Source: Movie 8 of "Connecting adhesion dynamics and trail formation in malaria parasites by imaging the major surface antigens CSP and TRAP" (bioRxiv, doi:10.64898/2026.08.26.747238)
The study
The authors image fluorescently tagged surface proteins in Plasmodium berghei sporozoites, the crescent-shaped stage transmitted by mosquitoes, as they glide on glass. TRAP is a membrane-spanning adhesin needed for gliding; it is stored in internal secretory vesicles (micronemes) and secreted at the apical (front) end.

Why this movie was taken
It shows a sporozoite chosen as the fast-moving example, to be compared with a slow-moving one, and was used to make a kymograph of signal along the parasite. The sporozoite, isolated from mosquito salivary glands, expresses endogenously GFP-tagged TRAP; no inhibitor is mentioned. Orbital ring TIRF excites mainly GFP close to the glass. Left: GFP-TRAP, inverted grey (darker means more signal). Middle: transmitted light (DIC). Right: merge, GFP-TRAP in magenta. Frames are 1 s apart; the printed clock (min:s) runs from 00:00 to 01:56. Scale bar 5 µm. The cell ends are not labelled in the frames.

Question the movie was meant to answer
Where is GFP-TRAP signal seen near the glass, and how does it behave over time relative to the parasite and to the substrate?

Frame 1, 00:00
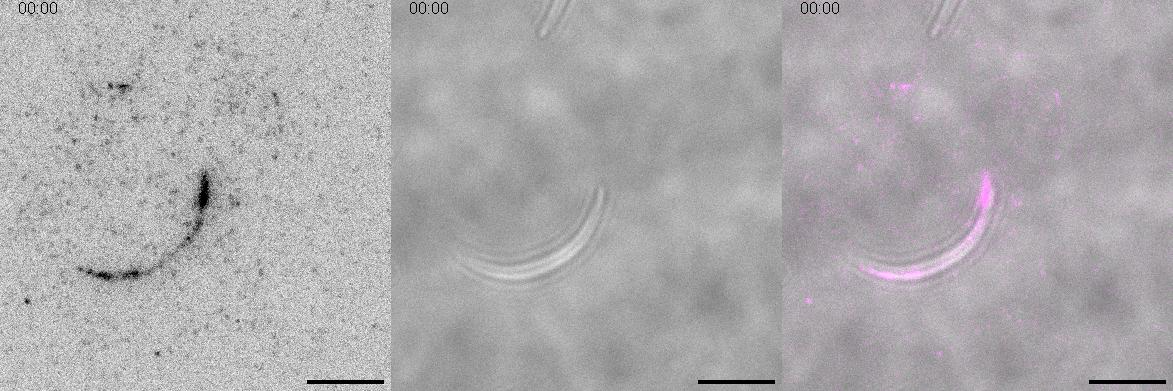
This is a single Plasmodium sporozoite, a crescent-shaped cell that on flat glass typically glides in circles without changing shape. In the established model, micronemes release TRAP at the apical end, where its outer part grips the substrate. Its cytoplasmic tail couples to the actin-myosin motor beneath the plasma membrane; driving TRAP rearward pushes the cell forward, and proteolytic cleavage then lets the adhesin go. The experiment asks where TRAP lies near the glass during fast gliding, and whether it travels with the parasite, stays fixed to the substrate, or is left behind.

At this moment GFP-TRAP is distributed unevenly along the crescent. One end holds a dense, elongated pool, the middle is thin and faint, and the other half carries a patchy stretch. The dense pool could be stored or freshly secreted TRAP at the apex, but adhesin gathered at the rear is also possible, so the direction of movement must decide. Because TIRF reports proximity as well as amount, the faint middle may simply sit higher above the glass. Scattered puncta away from the cell, denser on its concave side and beyond, are probably TRAP shed during earlier gliding, though nonspecific debris can't be excluded. A single frame cannot show motion.

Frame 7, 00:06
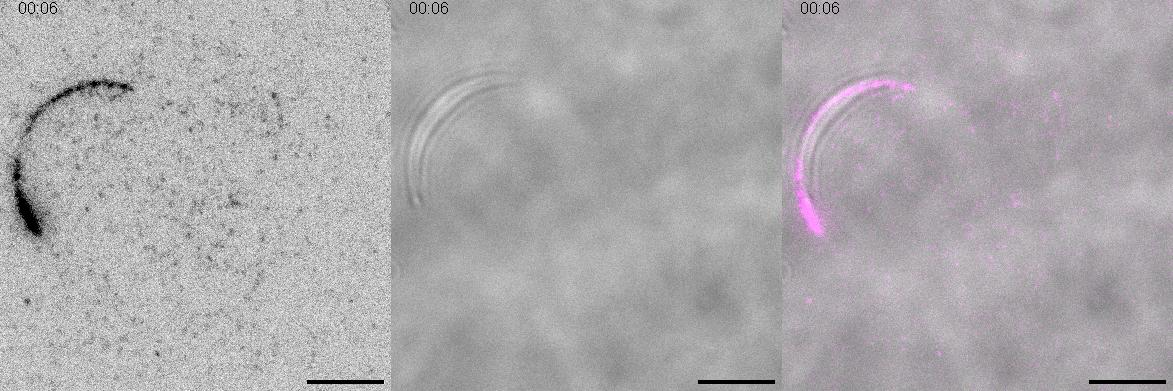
The sporozoite glides in a smooth circle at roughly 3–4 µm/s, covering more than half a turn in 6 s. The end with the dense GFP-TRAP pool leads, so it is the apical end, ruling out the earlier alternative that this pool marks the rear. The pool is renewed near the tip as the cell advances, and looks larger and denser by 00:05–00:06, from fresh secretion, closer contact, or both.

Not all TRAP keeps pace. From about 00:03 to 00:05, one stretch stays nearly fixed on the glass while the parasite slides past it, so it sits first beneath the front and then toward the rear. This fits substrate-anchored TRAP driven rearward relative to the cell, though changing membrane height could contribute. By 00:06 that stretch has thinned.

The vacated arc keeps only sparse puncta, so little TRAP is visibly deposited. The parasite re-crosses a punctate cluster present at 00:00, supporting the idea that it was an earlier deposit.

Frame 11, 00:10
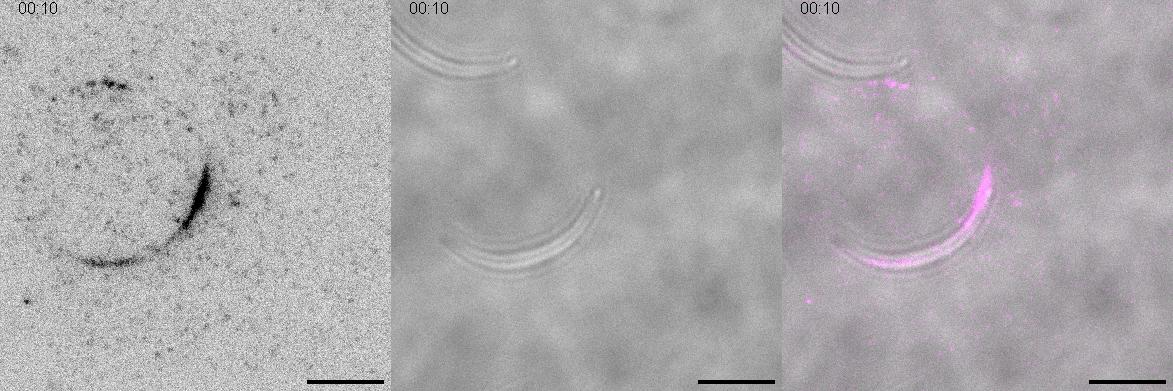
The sporozoite now leaves a clear TRAP deposit behind, so the earlier note that little was deposited holds only for the first part of this lap. At 00:06 its rear lay over a patchy stretch roughly 3 µm long. By 00:07 the cell has moved off, and the beaded patch stays in place through 00:10. One end of it coincides with the cluster visible at 00:00, while the other end is new, so this lap extended an older deposit. The stretch held signal from the apex's passage at 00:03 until the rear left it, as adhesin fixed to the glass would; release is presumably by proteolysis or with torn-off membrane. The next arc is left nearly clean, so deposition is uneven.

Gliding stays steady at about 3–4 µm/s, and the apical pool keeps leading. Weaker rear signal repeatedly lies where the apical pool was about 2 s earlier, consistent with TRAP holding position on the glass as the cell slides over it. At 1 s sampling, a patch carried at the rear is also possible.

A second sporozoite glides into view beside the deposit at 2 µm/s or more, in the same focus as the first, but shows no distinguishable TRAP signal. Low GFP-TRAP is likelier than a body far above the TIRF field.

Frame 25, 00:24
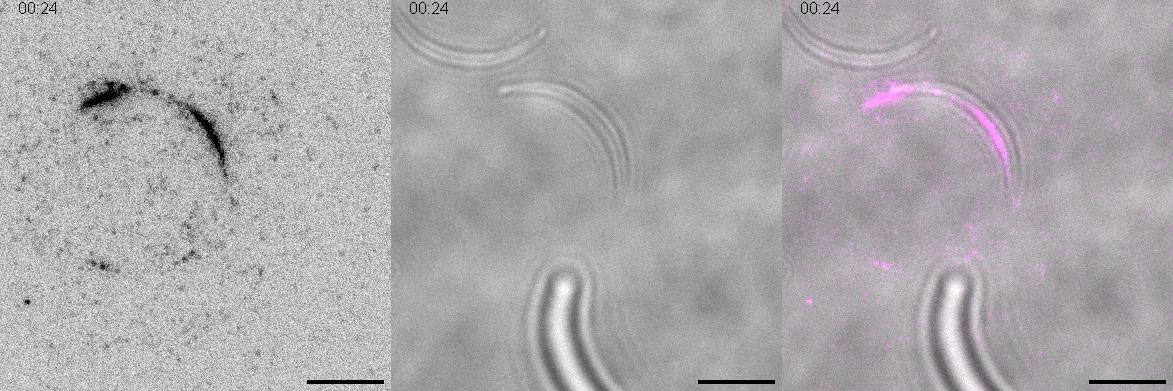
The sporozoite completes about one and a third more laps at an average near 3.6 µm/s, but nearly stalls on the way. Its apical TRAP pool covers only about 2 and then 1 µm per second from 00:16 to 00:18, then jumps almost 5 µm. Where the pool paused, TRAP stays on the glass: that spot lies behind the apex at 00:19, under the rear by 00:20–00:21, and remains as a beaded deposit from 00:22. The ground was nearly clean just before, so this looks like newly anchored adhesin over which the whole body slid. Slowing and lasting anchorage coincide; the frames don't show which caused which.

Elsewhere the case is weaker. Rear TRAP at 00:12 and 00:24 overlaps the apical pool's position 2 s earlier, but the ground between passages is often faint. GFP-TRAP lines much of the cell at 00:12 and shrinks to an apical and a rear patch by 00:17, so the middle probably lifts off intermittently. The first deposit survives another crossing with little gain.

The second sporozoite leaves and returns at the edge of the field, circling in focus without TRAP signal. From 00:15 a third body, thick and out of focus, enters from the opposite side, probably a sporozoite still suspended above the glass.

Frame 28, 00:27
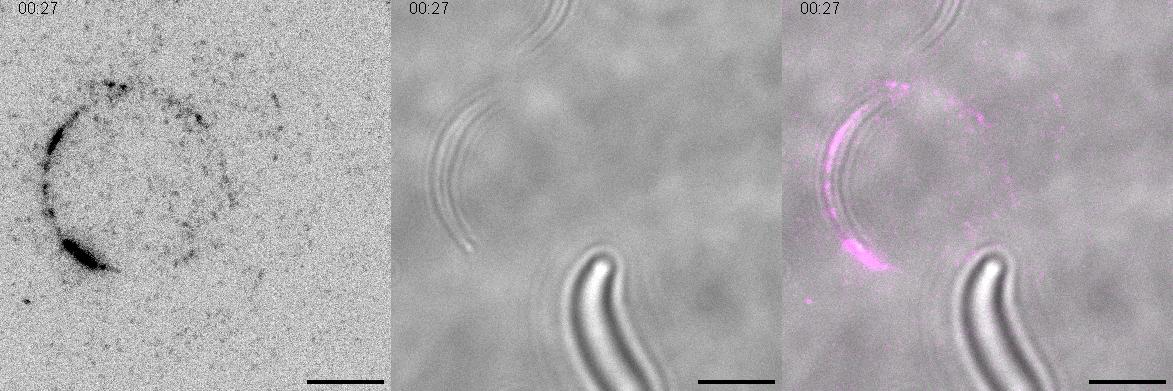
The sporozoite keeps gliding behind its apical TRAP pool, a little faster than its earlier average, at about 4 µm/s or slightly more. The GFP pool lies ahead of the transmitted-light outline, probably because the channels are captured sequentially.

The rear patch at 00:26 and 00:27 again lies where the apical pool was 2 s before, yet each site is faint in the intervening frame, and the patch stays roughly 7–8 µm behind the pool. Here the 2 s overlap need not mean TRAP fixed to the glass: a rear zone travelling with the cell would produce it too. Such a zone could be a moving contact. It could also be partly internal, because TRAP is stored in micronemes that spare the nuclear region (PMC12583564), and stores on either side of the nucleus would keep a fixed spacing. Anchored TRAP could still fade and return if the middle lifts, and these frames don't separate the three.

The surest substrate-bound TRAP is what the rear abandons. The deposit from the 00:17–00:18 pause and the older patch both survive, and faint puncta remain along the vacated arc. Most of the rear signal isn't left there, so it probably moves on with the cell.

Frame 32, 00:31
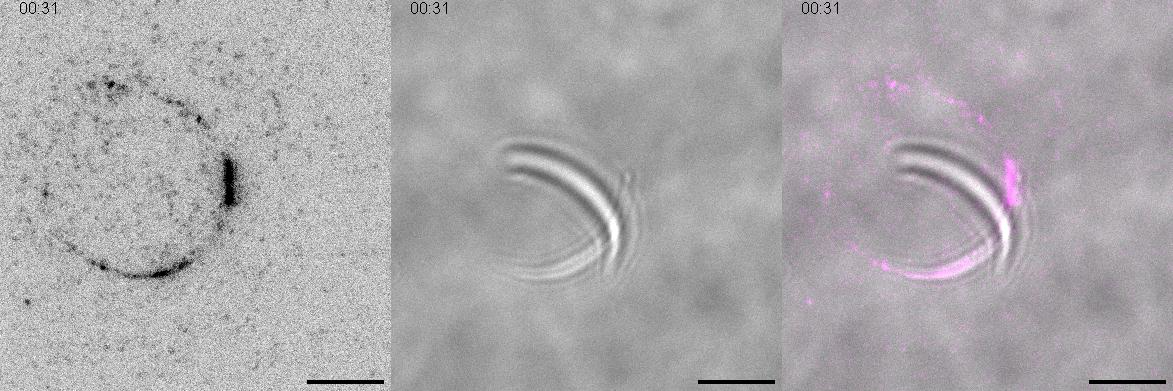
The sporozoite glides another 13 µm or so while its rear TRAP zone moves forward with it. The apical pool averages about 3.3 µm/s, dipping only between 00:28 and 00:29. The rear patch advances in every frame and stays about 7–8 µm behind the pool, while ground beneath the apex thins to a faint line before the rear arrives. This favours a zone carried by the cell, either a moving contact or an internal store, over one TRAP patch fixed to the glass; individual molecules could still anchor briefly within it. By 00:30–00:31 the rear has left one small new punctum and a nearly clean arc, so most of its TRAP was not deposited there.

The third, out-of-focus sporozoite swings across the path, looking straight at 00:29 and strongly curved by 00:30. It lies over the first cell at 00:31, still blurred and without TIRF signal, so it is probably turning in the medium above the glass and coming down. The second sporozoite, which was circling at the field's edge, has already left the view. The crossing doesn't stop the first cell or divert it, and the dip in speed came before the bodies overlapped, so contact is unlikely to have caused it.

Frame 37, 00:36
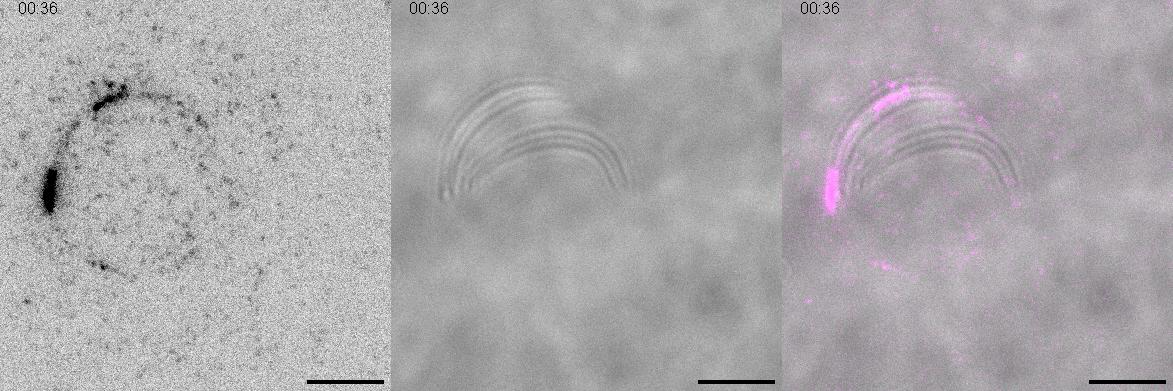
A neighbouring sporozoite settles onto the glass and begins to glide. The third body is bright and blurred at 00:32 and 00:33, sharpens at 00:34, and by 00:35–00:36 is in the same focus as the first cell, with both ends shifting along a curved path. It still shows no distinguishable TRAP signal. This suggests productive attachment within a few seconds of landing.

The TRAP-rich sporozoite completes just over another half turn meanwhile, its apical pool averaging about 3.7 µm/s, slower into 00:33 and faster (about 4.5 µm/s) into 00:34. The rear patch keeps pace through both phases, 7–8 µm behind the pool. Each site under the apex is mostly faint in the next frame, then occupied by the rear patch about a frame later. This further favours a rear TRAP zone that travels with the cell, whether a contact with rapid adhesin turnover or a store inside.

Shedding remains small. At 00:33 the rear looks beaded, and after it advances only sparse puncta remain there. The deposit laid down during the 00:17–00:18 pause stays fixed through 00:36, though the cell has crossed it again.

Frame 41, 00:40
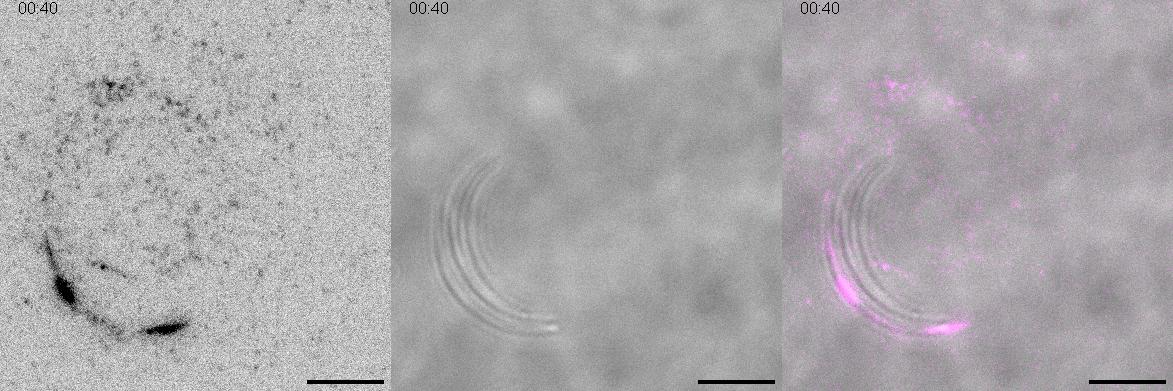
The sporozoite advances about 14 µm, swinging wider than on its last lap. Its apical TRAP pool slows to about 2.4 µm/s into 00:37, then recovers to about 4 µm/s. The rear patch slows and recovers too, holding 7–8 µm behind the pool while brightening from a weak, beaded stretch at 00:37 to a compact patch. This again fits two TRAP zones travelling with the cell, the rear one gaining TRAP or moving closer to the glass.

The new arc passes roughly 3 µm outside the deposit left after the 00:17–00:18 pause, which stays put, so old TRAP does not dictate the route. Shedding remains slight: a bead under the trailing end at 00:39 persists as a faint punctum after the cell moves on.

The newly settled neighbour now moves alongside, nested on the inner side and still without distinguishable TRAP signal. It had begun to move before the bodies nested, so it is more likely gliding than being towed. Its closeness might push the first cell outward, but that is a guess.

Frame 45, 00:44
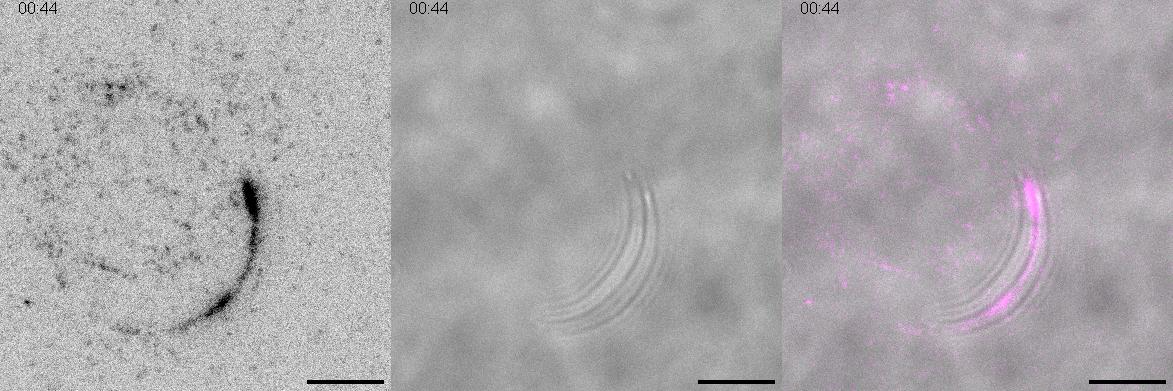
The sporozoite slows and then recovers while its two TRAP-rich zones keep in step. The apical pool advances about 11 µm in 4 s, dipping to roughly 2 µm/s into 00:42 and climbing to about 3.5 µm/s by 00:44. The rear patch matches this and stays about 7–7.5 µm behind. Because the cell is slower, the rear now needs closer to 3 s than 2 s to reach ground the apex occupied, so much of the usual 2 s match reflects spacing and speed rather than one patch fixed to the glass.

By 00:44 GFP-TRAP forms a nearly continuous line between the two zones while the rear patch narrows and spreads. The middle has probably settled closer to the glass, perhaps with TRAP redistributing along it. A faint patch where the rear lay at 00:42 now sits just behind the trailing end and may be a new deposit.

The neighbour travels nested on the inner side without distinguishable TRAP, its tip level with the first cell's at 00:42 and slightly ahead by 00:44. Drag between them could explain the slowing, but that is a guess.

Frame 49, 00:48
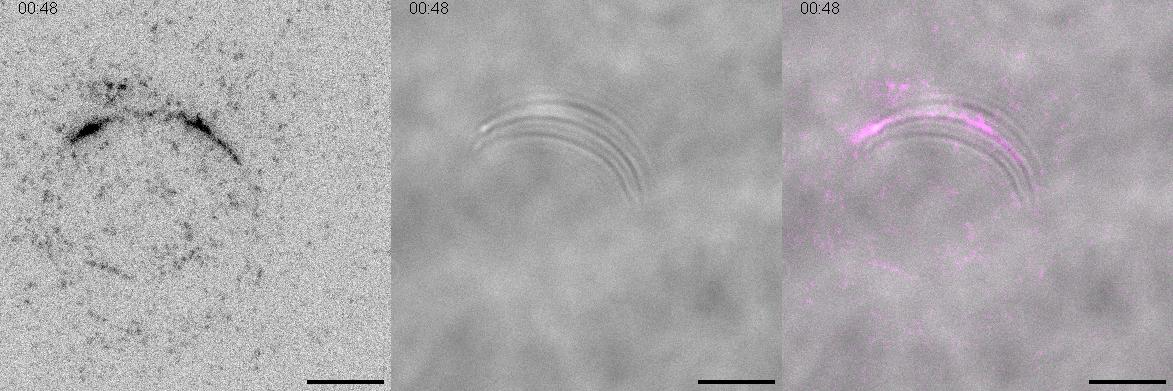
The sporozoite sustains its glide, its apical TRAP pool leading at about 3.7 µm/s into 00:45 and easing to about 3 µm/s by 00:48. The rear patch keeps within roughly 7–8 µm of it, again as a zone carried by the cell would, be it a contact or an internal store.

The link between the zones loosens: the nearly continuous GFP-TRAP line of 00:44 and 00:45 becomes thin and beaded by 00:47 and 00:48. The middle has probably lifted slightly, leaving small contacts. Some beads lie at similar places in the last two frames, so a minority of TRAP might be held on the glass as the body passes, though they are too faint to track confidently.

The rear tapers into a thin tail and leaves only weak puncta. The possible deposit from 00:44 has largely faded into sparse signal, so it was at most a minor one. Older deposits persist, and the apex passes about 2 µm inside one.

The neighbour stays nested on the inner side, its tip 1–2 µm ahead, still without distinguishable TRAP. Both cells keep their pace with the bodies this close, weakening my drag guess.

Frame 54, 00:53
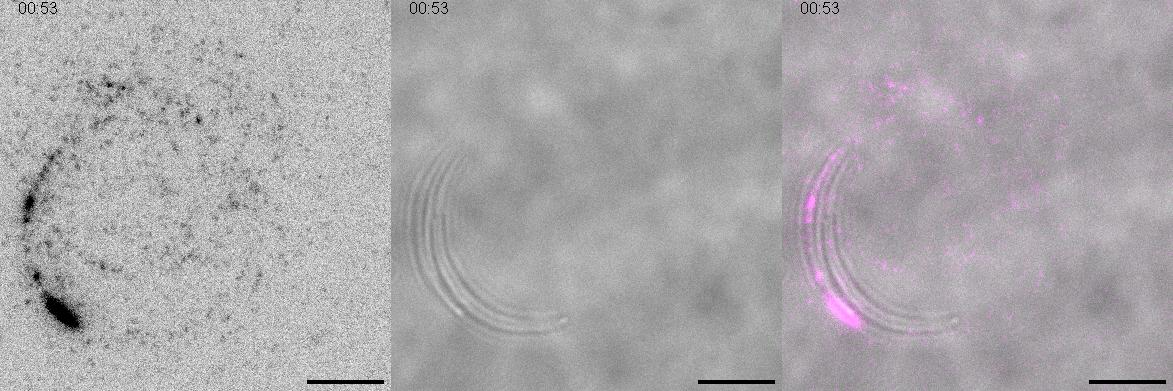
The neighbour overtakes the GFP-TRAP-rich sporozoite on its inner side, so it is probably gliding under its own power rather than being towed. Two DIC tips nearly level at 00:48 become clearly offset; by 00:53 the inner tip is roughly 7 µm ahead, beyond the apical TRAP pool. It still shows no distinguishable TRAP, so it may hold its contacts above the TIRF field or carry little GFP-TRAP.

The first sporozoite slows from about 3.5 to 2 µm/s into 00:51, then recovers to nearly 3 µm/s. Its apical pool becomes denser from 00:50, through secretion, closer contact or both. The rear zone thins and lags slightly, then catches up to about 7 µm behind.

One site lies beneath the apical pool at 00:49, keeps a bead at 00:50 and 00:51, then meets the rear patch at 00:52. This suggests a small substrate-held TRAP fraction alongside the travelling rear zone. Where the rear lay at 00:48, a punctum persists through 00:53, another sparse deposit.

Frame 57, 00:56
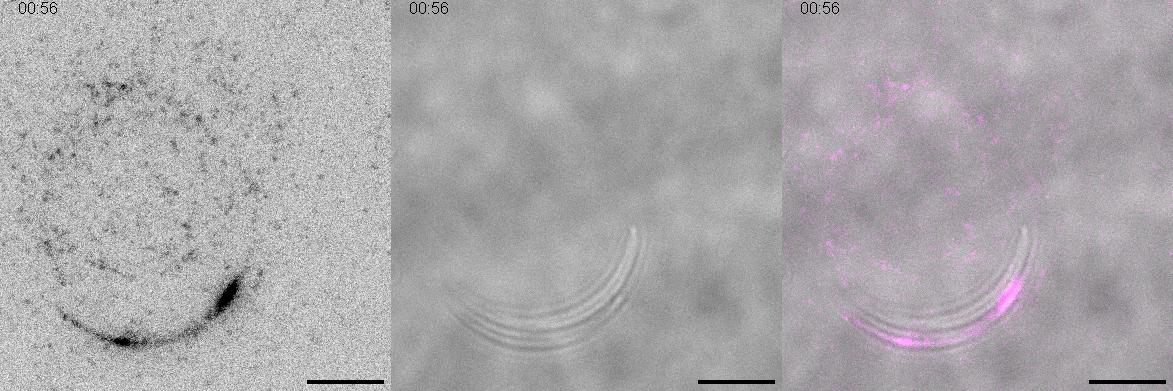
The sporozoite speeds up, its apical TRAP pool covering about 12 µm in 3 s, with a brief dip to roughly 3 µm/s into 00:55. The rear zone matches these changes and stays 7–8 µm behind, so it still behaves as a zone carried by the cell, contact or internal store.

A third patch now sits about 3 µm behind the apical pool from 00:53 to 00:55. The ground beneath the pool at 00:54 holds this patch at 00:55 and the rear zone at 00:56, as substrate-held TRAP would. The previous site fits less well: its middle patch lies about 1 µm ahead, and by 00:56 the middle is only a faint line. A short-lived contact moving with the cell remains possible.

The rear narrows to a thin tail and leaves little TRAP, while an older inner deposit stays fixed. The neighbour still leads, but the first cell regains some ground, supporting independent gliding.

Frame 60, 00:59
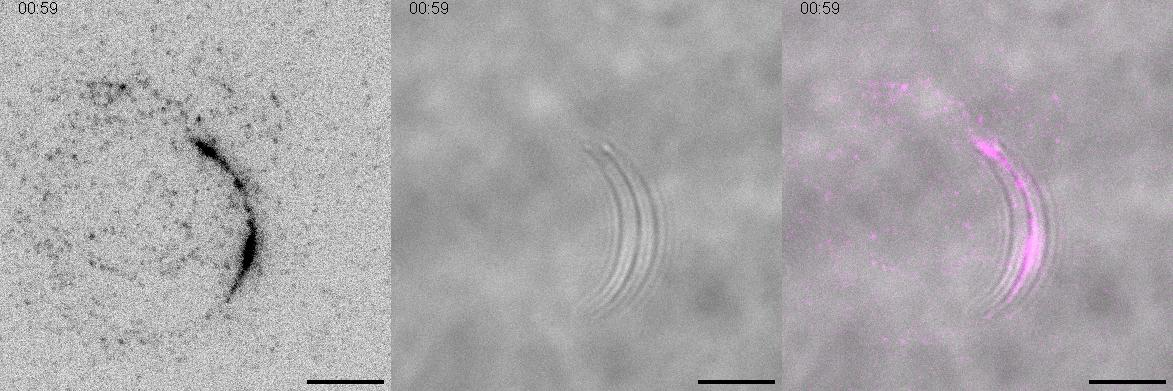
The sporozoite glides about 10.5 µm in 3 s, and its TRAP-rich zones move together. The apical pool covers roughly 3, 4 and then 3.5 µm per second; the rear patch follows about 7.5 µm behind. A smaller patch stays 3.0–3.3 µm behind the pool from 00:57 to 00:59 despite the changing speed. This weakens my idea of substrate-held TRAP there and favours a third patch travelling with the cell, within which adhesins may still turn over.

By 00:59 the rear patch is denser and longer than the apical pool, reversing the balance at 00:57. It now occupies the ground where the dense apical pool lay at 00:57, so TRAP held at that place is one explanation. Rearward TRAP transport or a tilt pressing the rear closer to the glass could also explain it. The vacated arc keeps only sparse puncta, so little TRAP is shed.

The neighbour slows to nearly 1 µm/s, its lead falling from about 5.5 to 1 µm. The first cell doesn't slow similarly, strengthening the case for independent motility.

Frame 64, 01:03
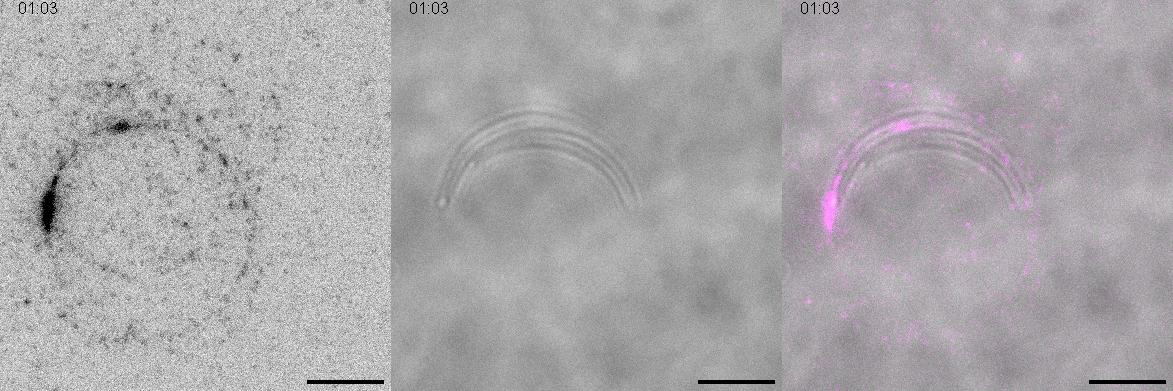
The TRAP-rich sporozoite overtakes its neighbour while its apical pool and rear TRAP zone stay coupled. The pool advances about 13 µm in 4 s, fastest into 01:00 (about 4 µm/s), slower to 01:02 (nearly 3 µm/s), then recovering; the rear patch follows 7–8 µm behind. By 01:03 the neighbour's front lies roughly 3 µm behind the first's, with no similar jolt in the first, further evidence of independent gliding.

The balance of TRAP flips back to the apex: the rear patch shrinks while the pool becomes denser and longer, probably through secretion, tilting, or both. The third patch is no longer distinct after 00:59, so it was short-lived.

Some TRAP stays on the glass. A faint streak where the trailing end lay at 00:59 persists, and a short patch where the rear lay at 01:01 remains at 01:03. Shedding thus contributes to the rear's decline, but the deposits look too faint to account for all of it.

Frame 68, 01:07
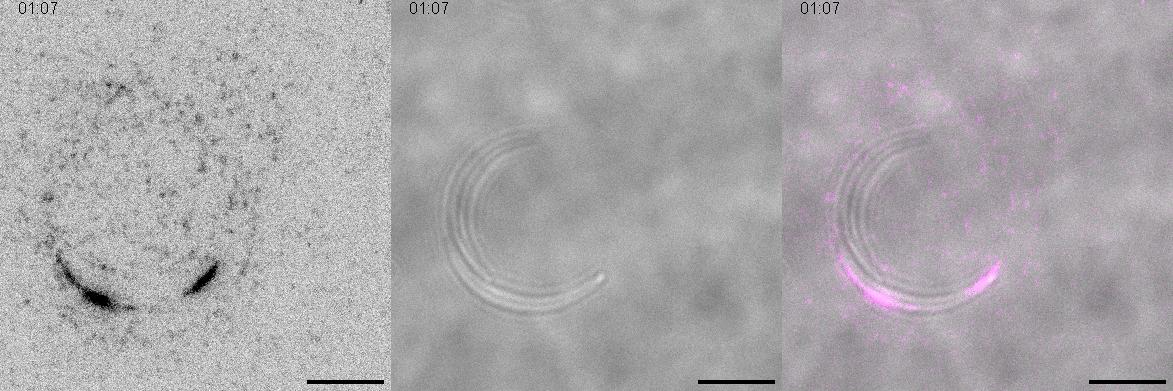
The sporozoite speeds up and eases off without uncoupling its TRAP zones. The apical pool advances about 14 µm in 4 s, roughly 4.5 µm into 01:04 and 3–3.5 µm per second after that. The rear patch matches each step, about 7.5 µm behind, as a zone carried by the cell would.

TRAP also bridges the two zones, briefly. Ground under the apex at 01:03 holds a bead at 01:04 and the rear patch at 01:05, as anchored adhesin would. However, a bead also sits about 4.5 µm behind the pool from 01:04 to 01:06, so a short-lived travelling contact fits too. By 01:07 the middle is almost blank, including where the apex lay a second earlier; most likely the body lifted there.

The rear regains density and a tapered tail, reversing the shift toward the apex at 01:03, through rearward TRAP flow, tilting or both. It leaves only a faint punctum where it lay around 01:05, so shedding stays minor. An older inner streak remains fixed as the cell passes about 2 µm outside it.

